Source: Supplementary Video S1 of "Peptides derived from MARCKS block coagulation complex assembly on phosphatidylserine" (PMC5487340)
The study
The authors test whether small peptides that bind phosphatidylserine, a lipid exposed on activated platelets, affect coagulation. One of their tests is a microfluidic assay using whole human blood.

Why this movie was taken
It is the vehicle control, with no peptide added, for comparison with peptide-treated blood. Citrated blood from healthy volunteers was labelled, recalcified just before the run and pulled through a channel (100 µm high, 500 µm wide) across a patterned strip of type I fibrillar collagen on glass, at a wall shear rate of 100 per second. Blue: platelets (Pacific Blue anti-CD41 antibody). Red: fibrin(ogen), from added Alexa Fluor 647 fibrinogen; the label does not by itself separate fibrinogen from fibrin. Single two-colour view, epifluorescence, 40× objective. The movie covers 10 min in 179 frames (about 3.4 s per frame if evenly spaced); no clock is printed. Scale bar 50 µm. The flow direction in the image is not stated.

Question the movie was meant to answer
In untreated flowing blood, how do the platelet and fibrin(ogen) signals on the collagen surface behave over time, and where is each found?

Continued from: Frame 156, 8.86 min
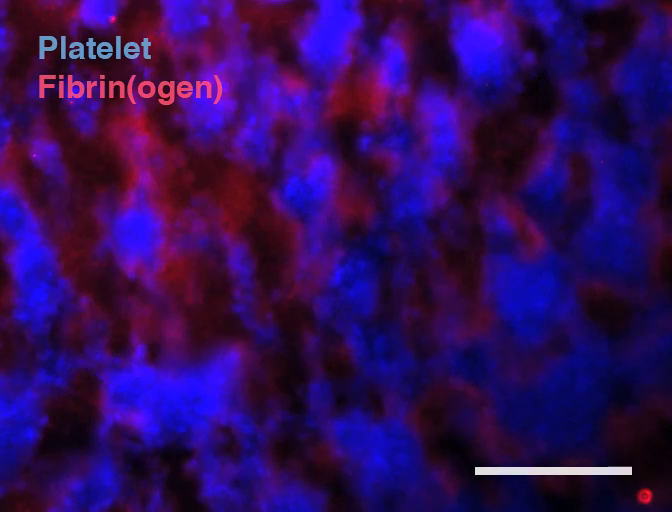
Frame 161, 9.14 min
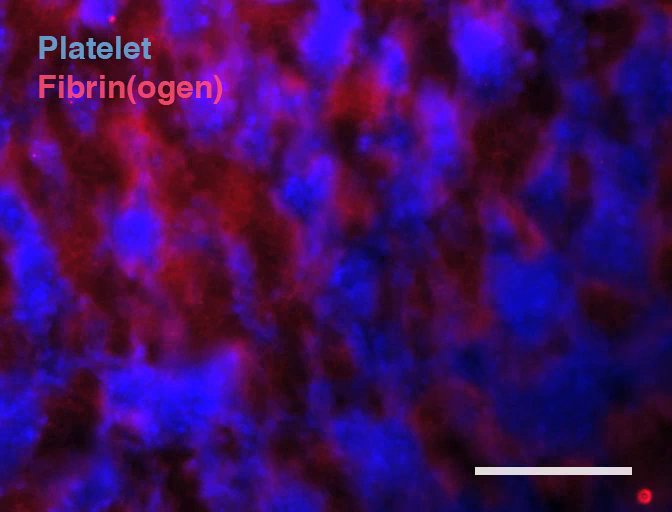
Fibrin(ogen) is still building up in the spaces between platelet aggregates. The interval's one new image keeps the widespread rise seen before and adds to it, so that rise was not a passing plasma signal. The gain is broadest over the sparsely covered side and strongest beside the upper corner of the large thrombus and in the gap leading to it. Continued accumulation fits thrombin still converting fibrinogen, perhaps retained by the fibrin itself, which binds thrombin strongly enough to hold it in a clot under venous flow in modelling based on microfluidic data [PMC6695209].

Gaps below the large thrombus remain darker than the main deposits, but they brighten too; the far-side gaps gain least. This argues against a uniform background rise, although the gap signal is still diffuse and fibrin above the focal plane could contribute.

Platelet aggregates neither grow nor shift, and no single platelets are seen to join or leave. The large thrombus's core remains fibrin(ogen)-poor.

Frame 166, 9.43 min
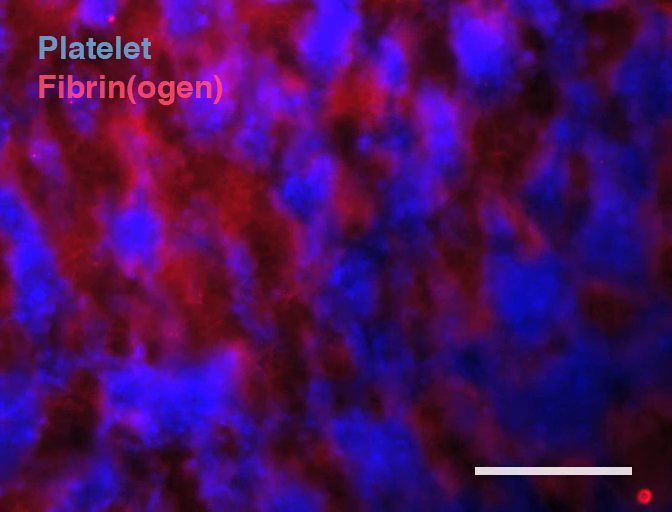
Fibrin(ogen) keeps accumulating between the platelet aggregates, now mainly by strengthening where it already lies. The interval's one new image adds another increment, a little smaller than the last, strongest in the gap between the small aggregate and the upper corner of the large thrombus. Increments in successive images about 17 seconds apart are best read as steady deposition sampled in steps. Sustained thrombin activity, converting fibrinogen still present in or delivered to the gaps, would explain this.

The gaps below the large thrombus are still comparatively dark, but they gain nearly as much as the bright deposits, so fibrin(ogen) is building there too. Far-side gaps gain much less, which points to local differences in thrombin supply, retention or focus. The gap signal is still too diffuse to show individual fibres.

Platelet aggregates neither grow, shift nor visibly contract, and the dense part of the large thrombus stays poor in fibrin(ogen) compared with the deposits beside it. Deposition is therefore continuing without visible platelet recruitment.

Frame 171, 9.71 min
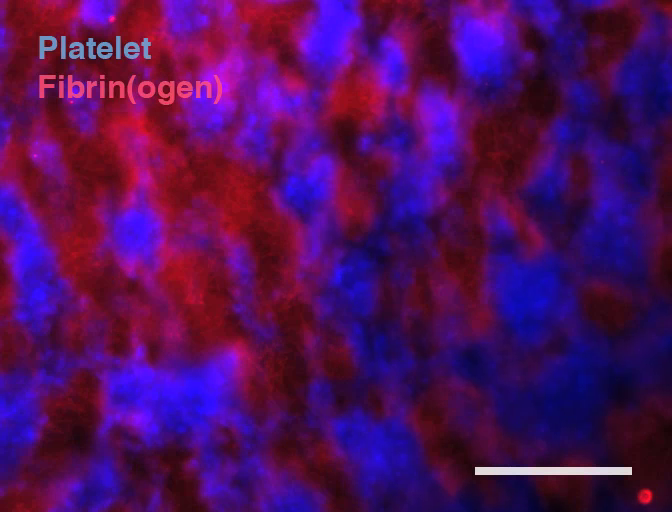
Fibrin(ogen) is still accumulating in the spaces between platelet aggregates, within the territory it already holds. The interval's one new image adds a further increment of similar size, again strongest in the gap between the small aggregate and the large thrombus's upper corner. Such repeated, retained gains fit continuing thrombin activity better than fluctuating plasma fibrinogen.

The gap deposit now shows a finer, thread-like texture, including beside the large thrombus's upper corner. Its contrast has increased since the previous image, and much of its pattern falls in the same places, so it is more likely to be structure in the deposit than image noise. This is the first hint of a fibrin mesh, although individual fibres are not yet clear.

Platelet aggregates keep their outlines, with no visible recruitment or contraction. The large thrombus still carries fibrin(ogen) mainly at its edges, and the gaps below it remain comparatively dark while brightening. In this untreated blood, then, platelets accumulated first, and fibrin(ogen) followed minutes later, mostly around and between the dense aggregates, with some overlap on looser platelets.

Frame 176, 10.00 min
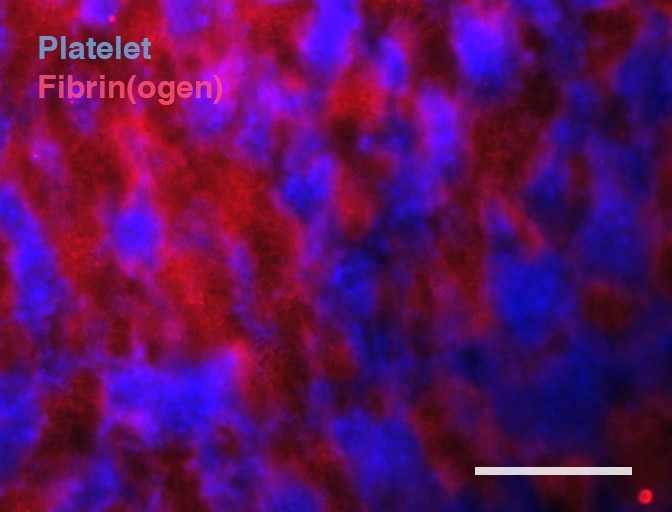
Fibrin(ogen) is still accumulating as the movie ends, so this untreated clot has not visibly reached a plateau. The last new image adds about as much as the two before it, with the gaps around the small aggregate and beside the large thrombus's upper corner gaining most and the darker gaps below the thrombus brightening too. Continuing thrombin activity, acting on fibrinogen in or reaching the gaps, probably drives this.

The fine texture in the gap deposit and beside the large thrombus's upper corner is now a visible network of thin threads. It repeats in the same places as in the previous image and with higher contrast, which favours a polymerised fibrin mesh over soluble or evenly bound fibrinogen. Single fibres still cannot be traced far, because in-focus threads lie in diffuse signal.

Platelet aggregates neither grow nor contract visibly, no single platelets join or leave, and the large thrombus's core stays fibrin(ogen)-poor. Phosphatidylserine and thrombin are unlabelled, so their role in this late, mainly between-aggregate deposition is inferred; comparison with peptide-treated blood would test the lipid's part.

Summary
In this vessel-wound model, collagen captures platelets from flowing blood. Activated platelets recruit others, and thrombin converts fibrinogen to fibrin; these molecular steps are known from other work, not labelled here. At 0 min only sparse, dim platelets are present. By 1.3 min some are firmly held and gathering neighbours, and by 3.4 min they have built separate aggregates. Between 4.0 and 4.6 min neighbouring aggregates merge into a thrombus about 45 µm across, mainly by newly captured platelets filling gaps, while weakly held platelets are lost. Fibrin(ogen) shows only specks and transient haze until faint signal tints loose platelet groups at about 6.3 min. It strengthens from 6.6 min while platelets are still being added quickly, so the two phases overlap. Between 8.0 and 8.3 min platelet gains and losses almost cease, just as fibrin(ogen) spreads into the gaps. It then rises to the end without a plateau, reaching gaps that were nearly dark at 8.57 min and showing a fine network texture by 10 min.

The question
The movie answers the timing and broad location clearly, and the nature of the fibrin(ogen) deposit in part. Platelets accumulate first, as patchy aggregates that enlarge and join (0.00, 3.43 and 6.29 min). Fibrin(ogen) follows after a lag of about six minutes, first on loose platelets and aggregate margins, then across the spaces between aggregates; from about 8.3 min it averages higher over bare gaps than over dense platelets. A lag of about five minutes was reported for blood with little factor XIIa inhibitor on collagen alone [PMC6064720]. Retained deposits, strand shapes and the late network favour fibrin, but the label cannot prove it, and the view cannot separate surface from out-of-focus signal. In the peptide movie, platelets also accumulate, yet the gaps stay almost free of fibrin(ogen) to the end. That contrast is one run each, so it illustrates rather than proves a peptide effect.

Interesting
1. Dense platelet cores stay fibrin(ogen)-poor at 10 min: the large thrombus's core carries about a third of the signal of the brightest deposits. Tight packing may exclude fibrinogen or keep it from entering; blur from fibrin above could even make the core look richer than it is. The pattern is clear; the cause is uncertain. Confocal stacks with a fibrin-specific antibody would test this.

2. Fibrin(ogen) fills platelet-poor gaps after the lag. Thrombin may spread from platelets, or contact activation on glass or collagen may contribute. The filling is clear, although its depth is not; its source is a guess. Corn trypsin inhibitor, which blocks factor XIIa, and annexin V with a thrombin sensor would help separate these.

3. Platelet exchange stops abruptly, losses as well as gains, within about half a minute as fibrin(ogen) spreads. In the peptide movie, which has little fibrin(ogen), some exchange continues. Fibrin might pin platelets and cover adhesive surfaces, as proposed for a fibrin cap that limits thrombus growth [PMC3681659]; alternatively, the clot may have slowed or blocked local flow. I am confident of the arrest, not of its cause. Tracer beads would report flow, and GPRP, which blocks fibrin polymerisation, would test whether fibrin is needed.

